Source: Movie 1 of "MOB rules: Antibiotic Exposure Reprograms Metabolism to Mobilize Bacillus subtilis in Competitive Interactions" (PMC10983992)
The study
The authors examine how B. subtilis populations on agar respond to low, subinhibitory doses of the translation inhibitor chloramphenicol, using plate assays, gene expression, metabolite measurements and regulator mutants. Streptomyces venezuelae is a natural producer of chloramphenicol.

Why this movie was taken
It is part of the basic description of the two-species interaction. One agar plate is seen from above against black. Spots are laid out as a cross: S. venezuelae in the horizontal row, B. subtilis in the vertical row, 1 cm between spots of each species. Six horizontal spots are clear in the first frame; the vertical spots are not obvious there. There is no fluorescent marker; colonies appear pale in ordinary light. The medium is probably GYM7 with 1.5% agar, at 30 °C, and the B. subtilis probably wild-type NCIB 3610. Frame interval and total duration are not given; no clock or scale bar is visible.

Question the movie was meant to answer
How do B. subtilis spots at different distances from S. venezuelae grow and change shape over time?

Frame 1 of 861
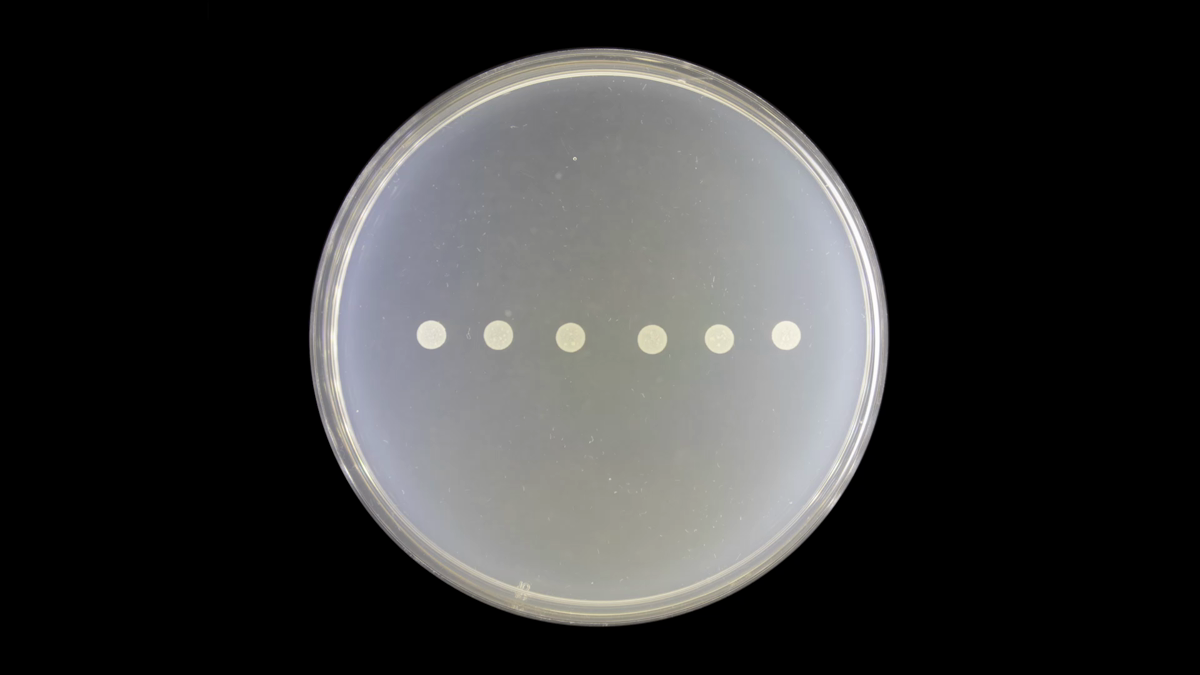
Two soil bacteria share this agar through the molecules they release into it. Streptomyces venezuelae grows as branching filaments that root into the medium, and later it can raise aerial hyphae and form spores. It is also known to make chloramphenicol, which binds the large ribosomal subunit and blocks peptide bond formation. The drug should spread by diffusion, so B. subtilis cells near the crossing of the two rows would meet a higher dose than cells farther out. B. subtilis normally builds a dense colony of motile, matrix-producing and sporulating cells, and a partial block of translation could shift that balance as well as slow growth. The cross therefore tests distance as a stand-in for dose.

At this moment only Streptomyces has visible biomass. Its six spots are already opaque, round and sharp-edged, with denser specks inside, which are probably clumps of mycelium. They were probably inoculated earlier, giving the producer time to start secreting. Their pale, even surface gives no clear sign of pigmented spores. B. subtilis forms no recognisable colonies along the vertical row, so its cells are probably freshly spotted and still too sparse to scatter much light. This cannot yet be read as inhibition, because even the far positions look bare, and the antibiotic itself is invisible here.

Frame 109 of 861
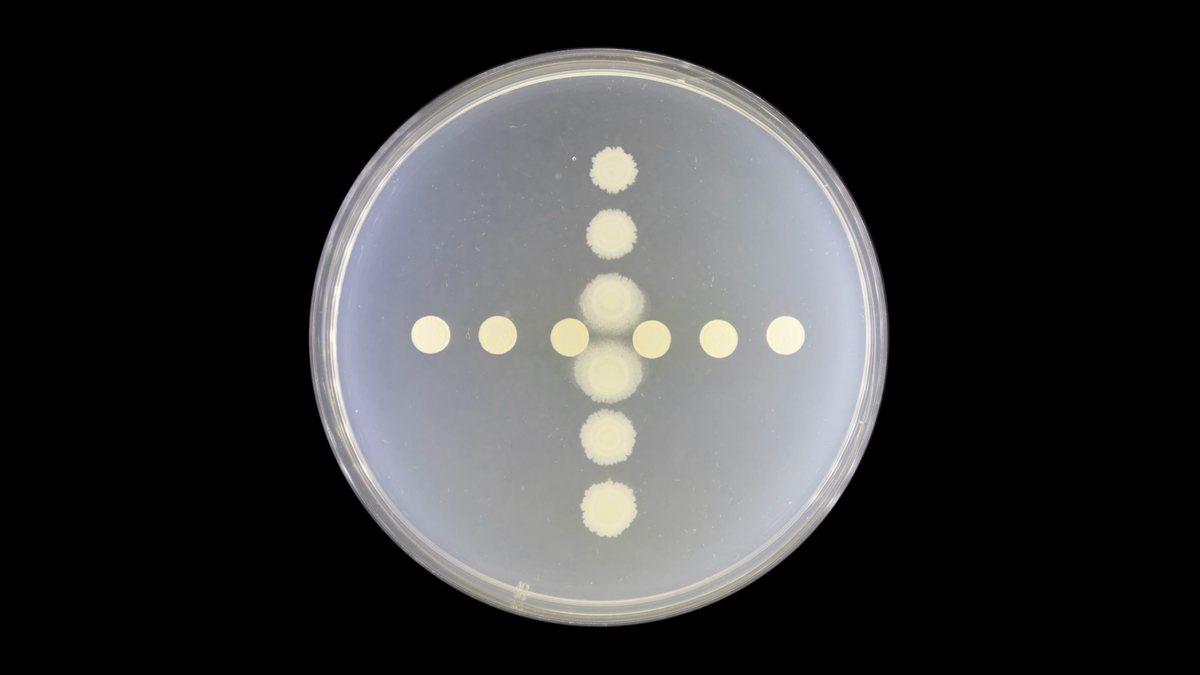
B. subtilis has grown from invisible inocula into dense colonies, and those nearest Streptomyces spread most. All six spots became faintly visible at about the same time and thickened together, so the inner pair shows no obvious growth delay. Distance mattered later, and so did direction. From about frame 80 the inner pair sent out a broad, hazy fringe from a dense core, toward the producer row and along the flanks of the nearest Streptomyces. Their far sides stayed lobed and advanced hardly faster than the evenly round outer colonies.

That thin fringe looks like cells moving outward as a sheet rather than piling up. In earlier work on this pairing, B. subtilis first migrated toward S. venezuelae, and subinhibitory chloramphenicol induced sliding, which needs surfactin and exopolysaccharide but not flagella (PMC5821984). Partial translation stress is therefore the likely trigger, though other Streptomyces products, local nutrients or crowding by the next colony on the far side could contribute.

The two inner fronts remain separated by a narrow clear strip, perhaps from nutrient depletion or mutual repulsion. Streptomyces has thickened and widened modestly, its round edges still intact.

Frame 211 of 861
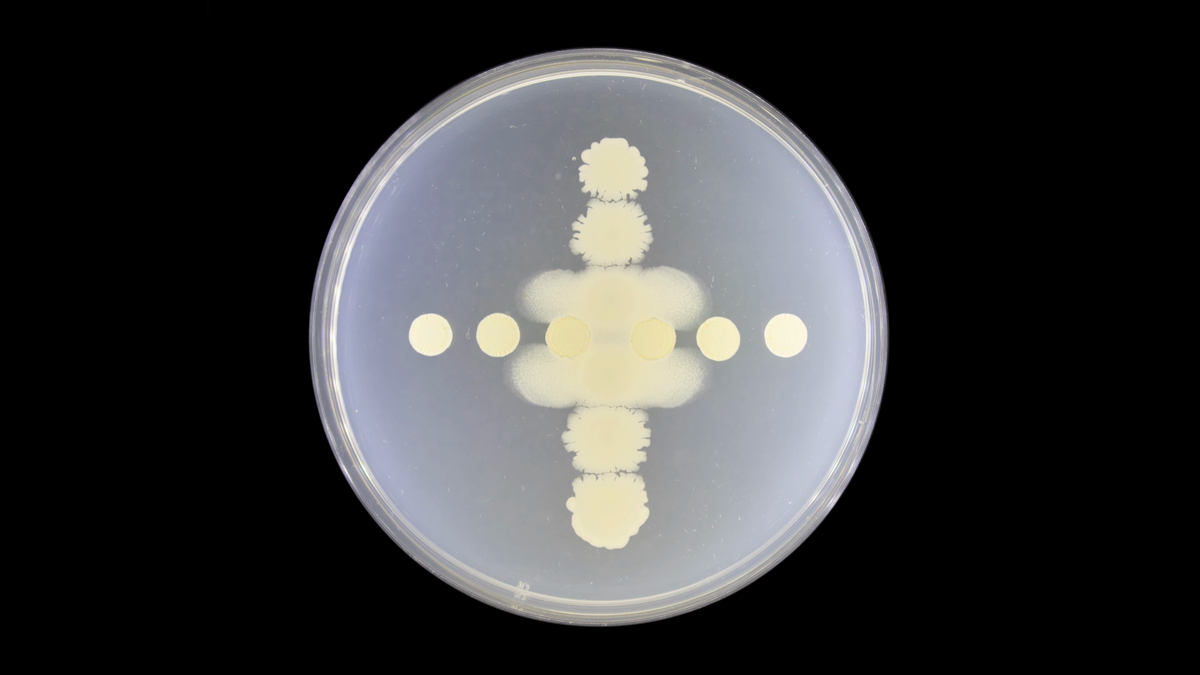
The inner B. subtilis colonies have moved fully into collective spreading, with their thin, grainy sheets running along both sides of the Streptomyces row while cells behind thicken the film. These fronts advance steadily, roughly four times faster than the sides of the next colonies out. That supports sliding near the producer, although the movie cannot exclude flagella. The broad wings also reflect geometry, since sibling colonies block outward spread.

The clear strip between the inner pair soon filled in, so it was a temporary gap rather than lasting repulsion. By contrast, thin dark seams persist against the second colonies and between the outer pairs. All spots are presumably one strain, so local depletion or dense matrix is likelier than kin rejection.

The second colonies form narrow, clefted fingers, the outermost broader lobes: a graded response, as a diffusing signal would give. B. subtilis touches the innermost Streptomyces without a visible killing zone, yet leaves a bare gap behind each, either shadowed or more inhibitory. Streptomyces still widens slightly.

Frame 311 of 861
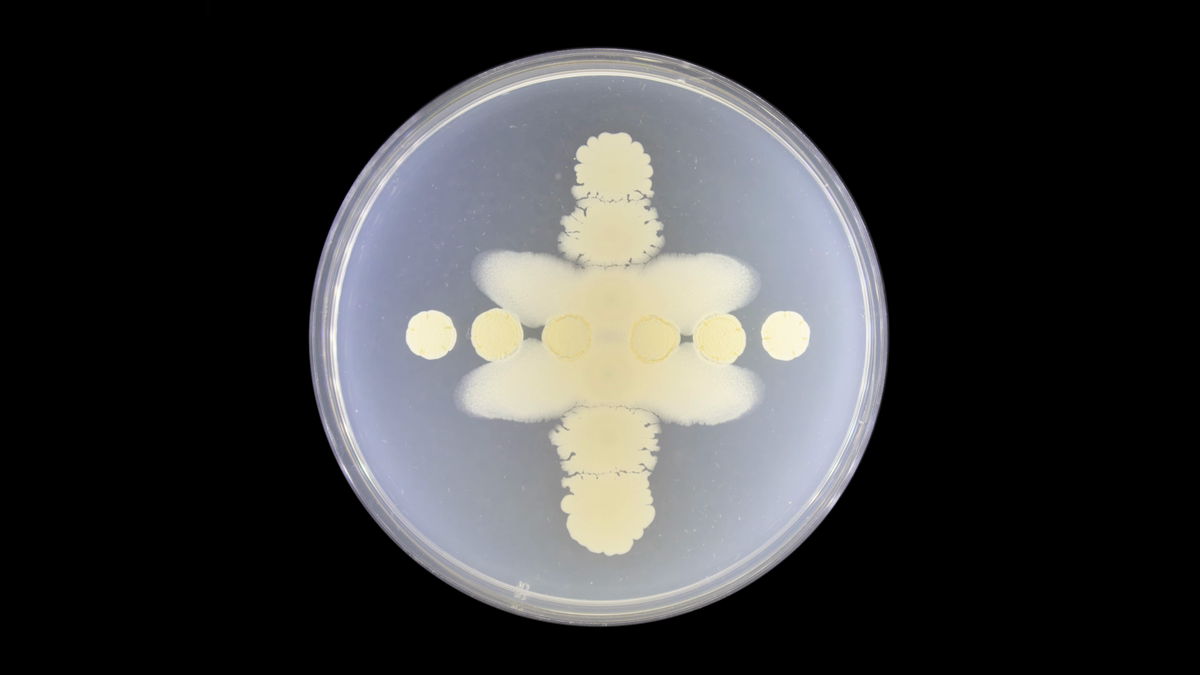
The inner B. subtilis colonies keep sliding, only slightly slower than before. Their tips gain about 8 mm, against about 9 mm in the previous interval, and that is still four to five times as much ground as the sides of the second colonies cover. Cells behind the thin front multiply into an opaque film. The sheets now flank the second Streptomyces colonies. If chloramphenicol is the trigger, the whole producer row probably keeps supplying a stimulating dose as they travel.

The sheets also veer away from that row, leaving bare wedges before the outermost Streptomyces. The same deflection was reported earlier for this pairing (PMC5821984). Cells may advance best at an intermediate dose, but producers drawing down nutrients nearby could steer them too. The gaps between the first and second Streptomyces have closed to small pockets, so those areas permit slow invasion; a purely lethal zone is unlikely.

Streptomyces survives contact: all its colonies widen, the second developing a pale rim and the outermost short radial creases. The enclosed innermost ones widen least and gain a folded edge, perhaps from competition or crowding.

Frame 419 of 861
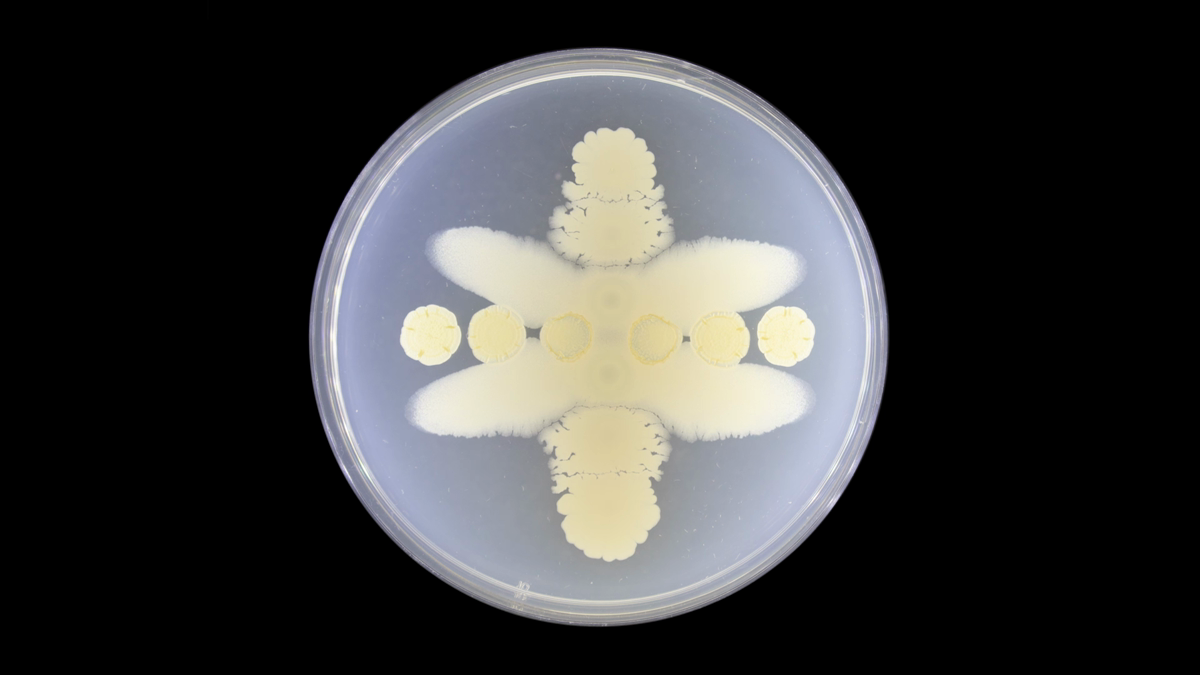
The inner B. subtilis colonies keep sliding while slowing gradually, and the fast state is now plainly local. Their hazy tips gain about 7.5 mm, a pace roughly a fifth below that of the first sheets. The flanks facing away from Streptomyces gain only 2 to 3 mm, against little more than 1 mm for the sides of the second colonies, and roughen into a fine fringe. Cells of one population therefore behave differently by position, which fits a local dose or nutrient cue read at the front better than a fixed, heritable switch. The tips now run alongside the outermost Streptomyces, still without covering it, and the bare wedges stay open.

The pockets between the first and second Streptomyces lose about half their remaining area, but far more slowly than before. The invasion continues while weakening, through inhibition or exhausted agar, and the widening second Streptomyces probably takes part of that space.

Streptomyces growth tracks how enclosed each colony is: the outermost widen and become lobed, the second widen less, and the innermost hardly expand. The innermost also turn grainy and greyish inside a thickened, folded rim, perhaps from sporulation, starvation or lysis under B. subtilis pressure; the movie cannot distinguish these.

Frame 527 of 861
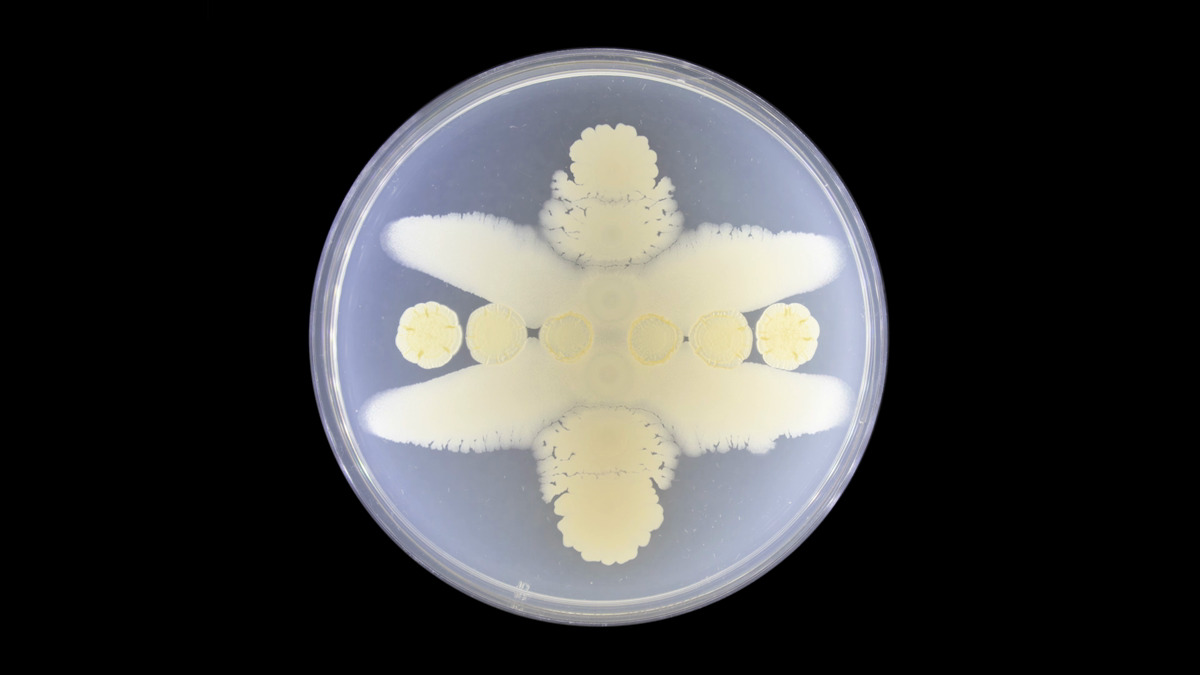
The inner B. subtilis colonies keep sliding even after passing the last producer, though more slowly. All four tips advance about 6.5 mm, against 7.5 before, and head toward the plate edge, so their pace is now about a third below that of the first sheets. Proximity to a spot does not set front speed directly: chloramphenicol may have diffused that far, or the cells may stay in the sliding state for some time. Their hazy leading zones narrow and whiten, so dense growth now follows close behind the edge, which fits weakening spreading. Falling nutrients, drying agar or a changing dose could each cause this.

On the outer flanks, which gain about 2 mm, the fringe splits into clefted fingers, likely reflecting slower, growth-limited expansion. One smooth sector on a flank begins to bulge ahead of its neighbours. The second colonies gain nearly as much as the flanks, and the outermost tips only about 0.5 mm, keeping the distance gradient.

The outermost Streptomyces widens mainly away from its neighbour, with deeper lobes, which fits growth toward unused nutrients. The enclosed pockets persist, while the innermost producers barely grow and look greyer.

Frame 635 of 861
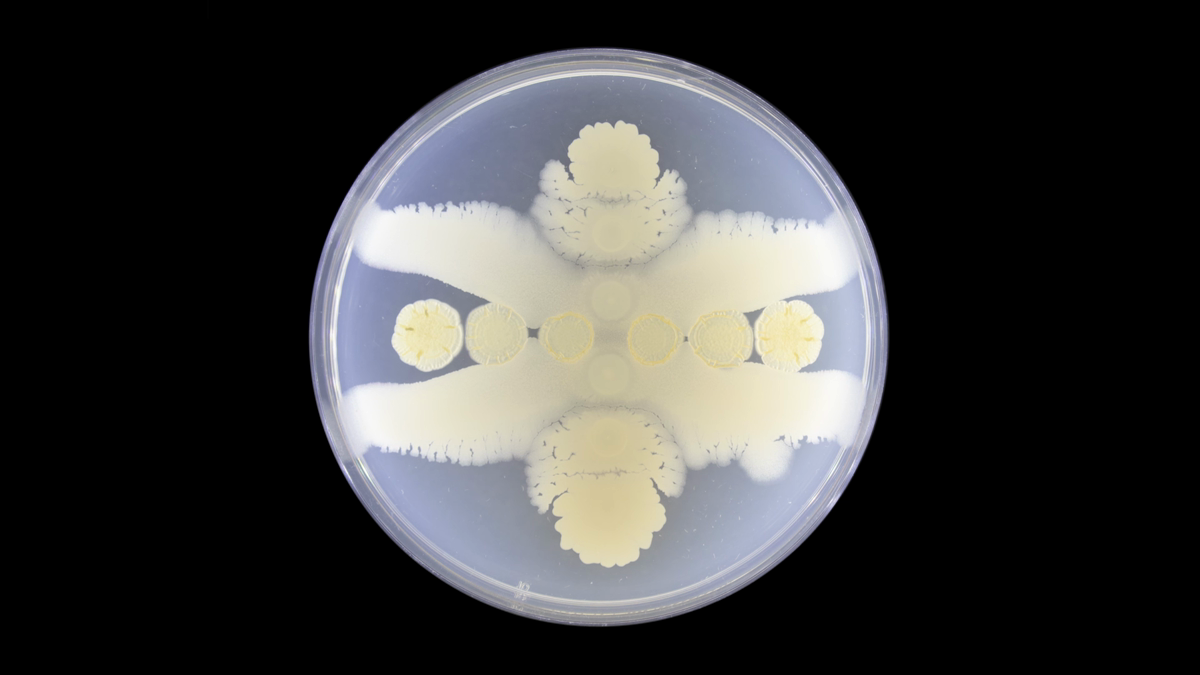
The inner B. subtilis colonies are running out of agar: the tips gain ground mainly in the first half of this interval, then slow and broaden into blunt fronts against the dish wall. The wall and its agar meniscus probably limit spreading, so this final halt does not show that the sliding signal has gone, although the fronts were already slowing before they arrived.

One sector on an inner colony's outer flank breaks away, growing from a small bump into a smooth, hazy fan that gains about 4 mm, while neighbouring fingers gain 1.5 to 2 mm. A spontaneous variant with altered motility or matrix could do this, as could locally wetter agar. My earlier preference for local cues over heritable states therefore needs an exception here.

The original inner inocula change from ringed patches to even discs, perhaps as the oldest cells sporulate or lyse. The second Streptomyces also become duller and grainier, resembling the enclosed innermost pair earlier. The outermost keep expanding toward open agar, and the wedges beside them remain bare.

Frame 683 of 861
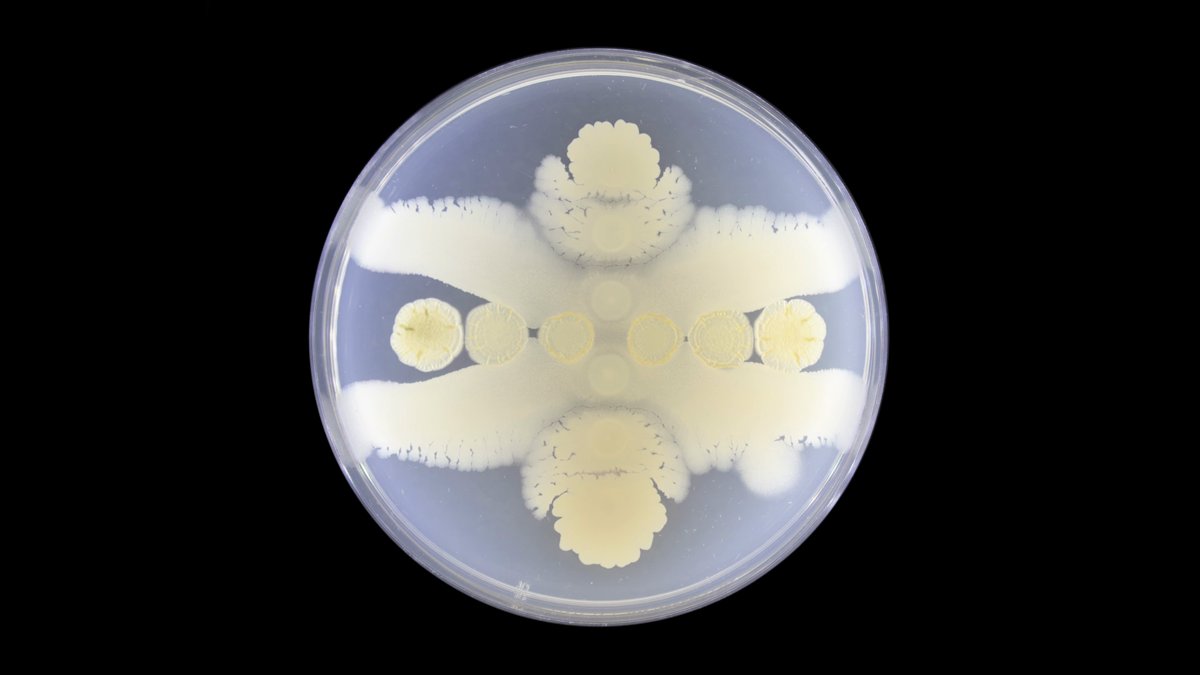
One outermost Streptomyces colony now begins to darken at its centre, and this differs from the greying seen earlier in its inner neighbours. Those lost brightness evenly and turned grey, whereas here the oldest mycelium gains a deeper tint and coarse grain from early in the interval. The change spreads outward while the younger rim stays pale. S. venezuelae spores are pigmented (PMC8788739), so spore formation is a likely cause. Melanin or lysis remains possible. Open agar still borders much of this colony and B. subtilis has not covered it, so direct attack is an unlikely trigger. Its counterpart at the other end of the row has not clearly followed.

The breakaway B. subtilis fan advances about 2.5 mm while neighbouring fingers gain less than 1 mm, keeping its threefold advantage as it moves away from Streptomyces. A stable variant would explain that persistence, though wetter agar remains possible.

The inner colonies' main tips are essentially stopped at the wall. Near it their sides creep slightly into the wedges, but next to Streptomyces they hardly move, consistent with local inhibition or depletion.

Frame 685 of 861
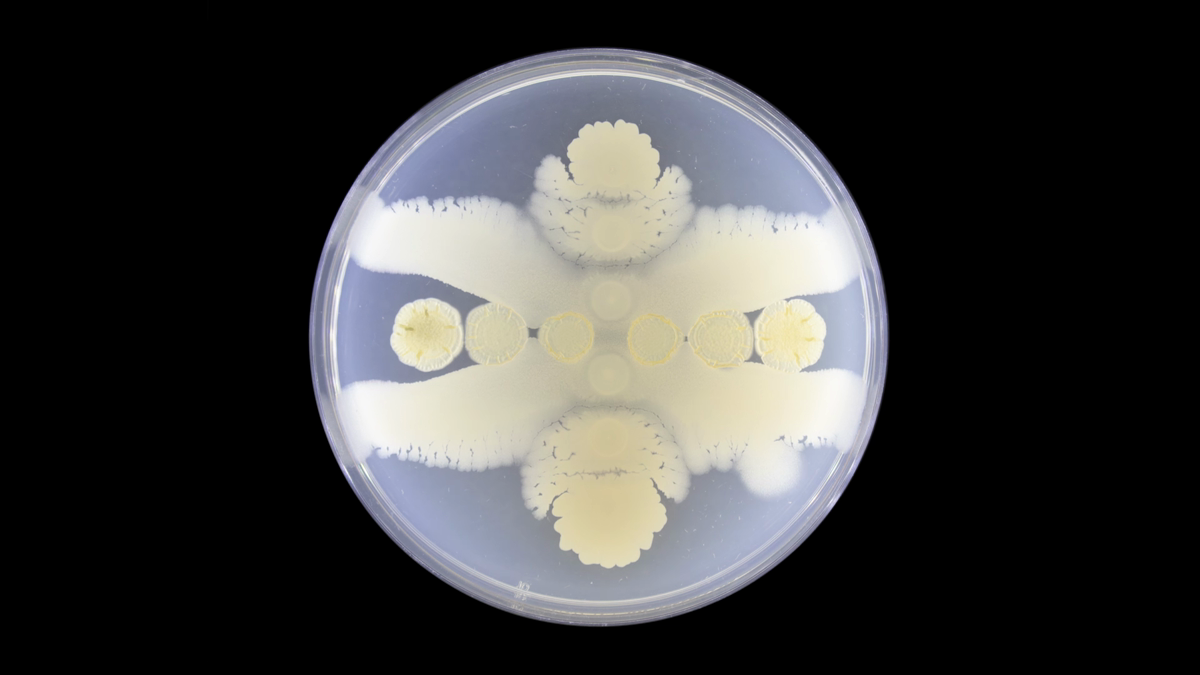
Neither species changes visibly over these two frames, which is what the slow, growth-driven processes on this plate predict. At its recent pace the breakaway B. subtilis fan would gain less than one pixel in this time, so its apparent stillness does not mean it has stopped. The inner colonies' main tips remain held at the wall, and the bare wedges beside Streptomyces stay open. Of the two enclosed pockets, one persists and the other is almost closed.

The darkening centre of the outermost Streptomyces colony also looks the same. Whatever its cause, the change is gradual rather than a sudden collapse of the mycelium. The slight overall shift in tone affects both species at once, so it says nothing about pigment or cell density.

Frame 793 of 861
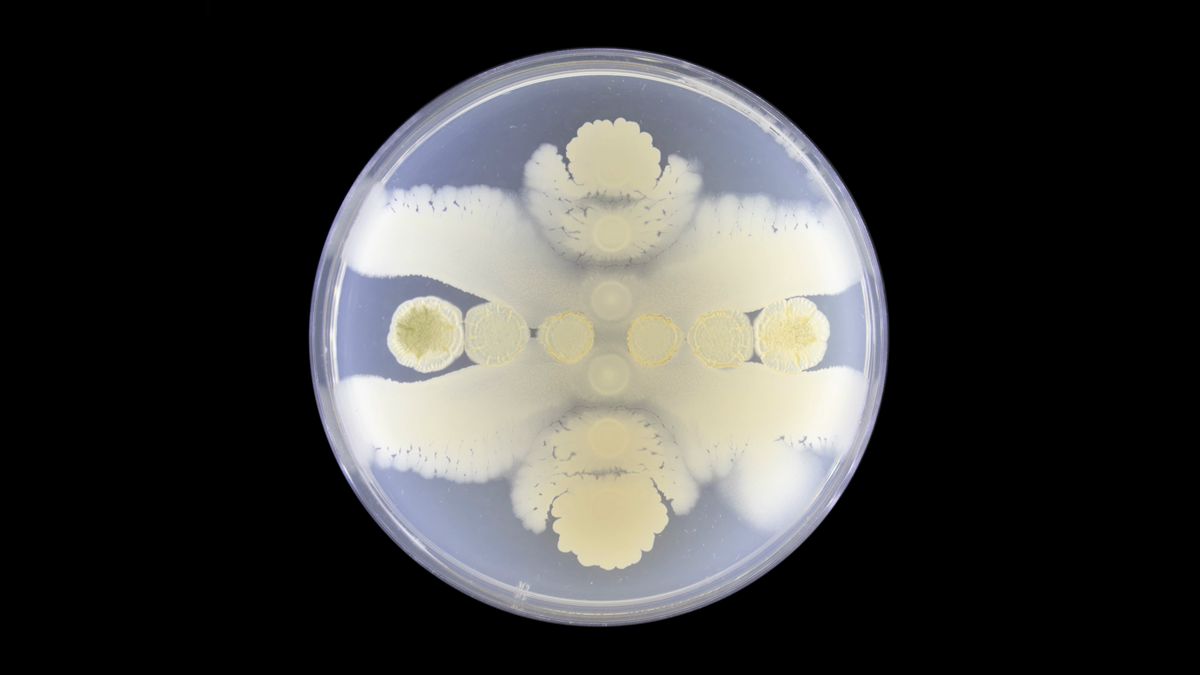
Sliding at the wall-bound main tips is over, but B. subtilis is finding faster routes elsewhere. By about a third of the way through the interval, pale growth appears along the dish wall just beyond an inner colony's blunt tip. It lengthens along the rim past the nearby second colony and turns scalloped. That growth is probably B. subtilis carried in meniscus fluid from the tip that reached the wall, so the wall I called a limit may also be a path. Contamination cannot be excluded. Later a small hazy tuft emerges from the shoulder of that second colony.

The breakaway fan gains about 5 mm while neighbouring fringes gain about 2 mm, its edge turns diffuse, and it too meets the wall. Its lead, far from the producers, fits a heritable motility or matrix variant, wetter agar, or a drug signal that has slowly diffused outward.

Fringe clefts stay fixed while the fronts pass beyond them with fewer new gaps. The outermost colonies hardly advance.

The first outermost Streptomyces darkens through most of its centre, and its counterpart begins the same grainy darkening about 100 frames behind. This supports an age-linked programme, probably sporulation. The wedges remain bare.

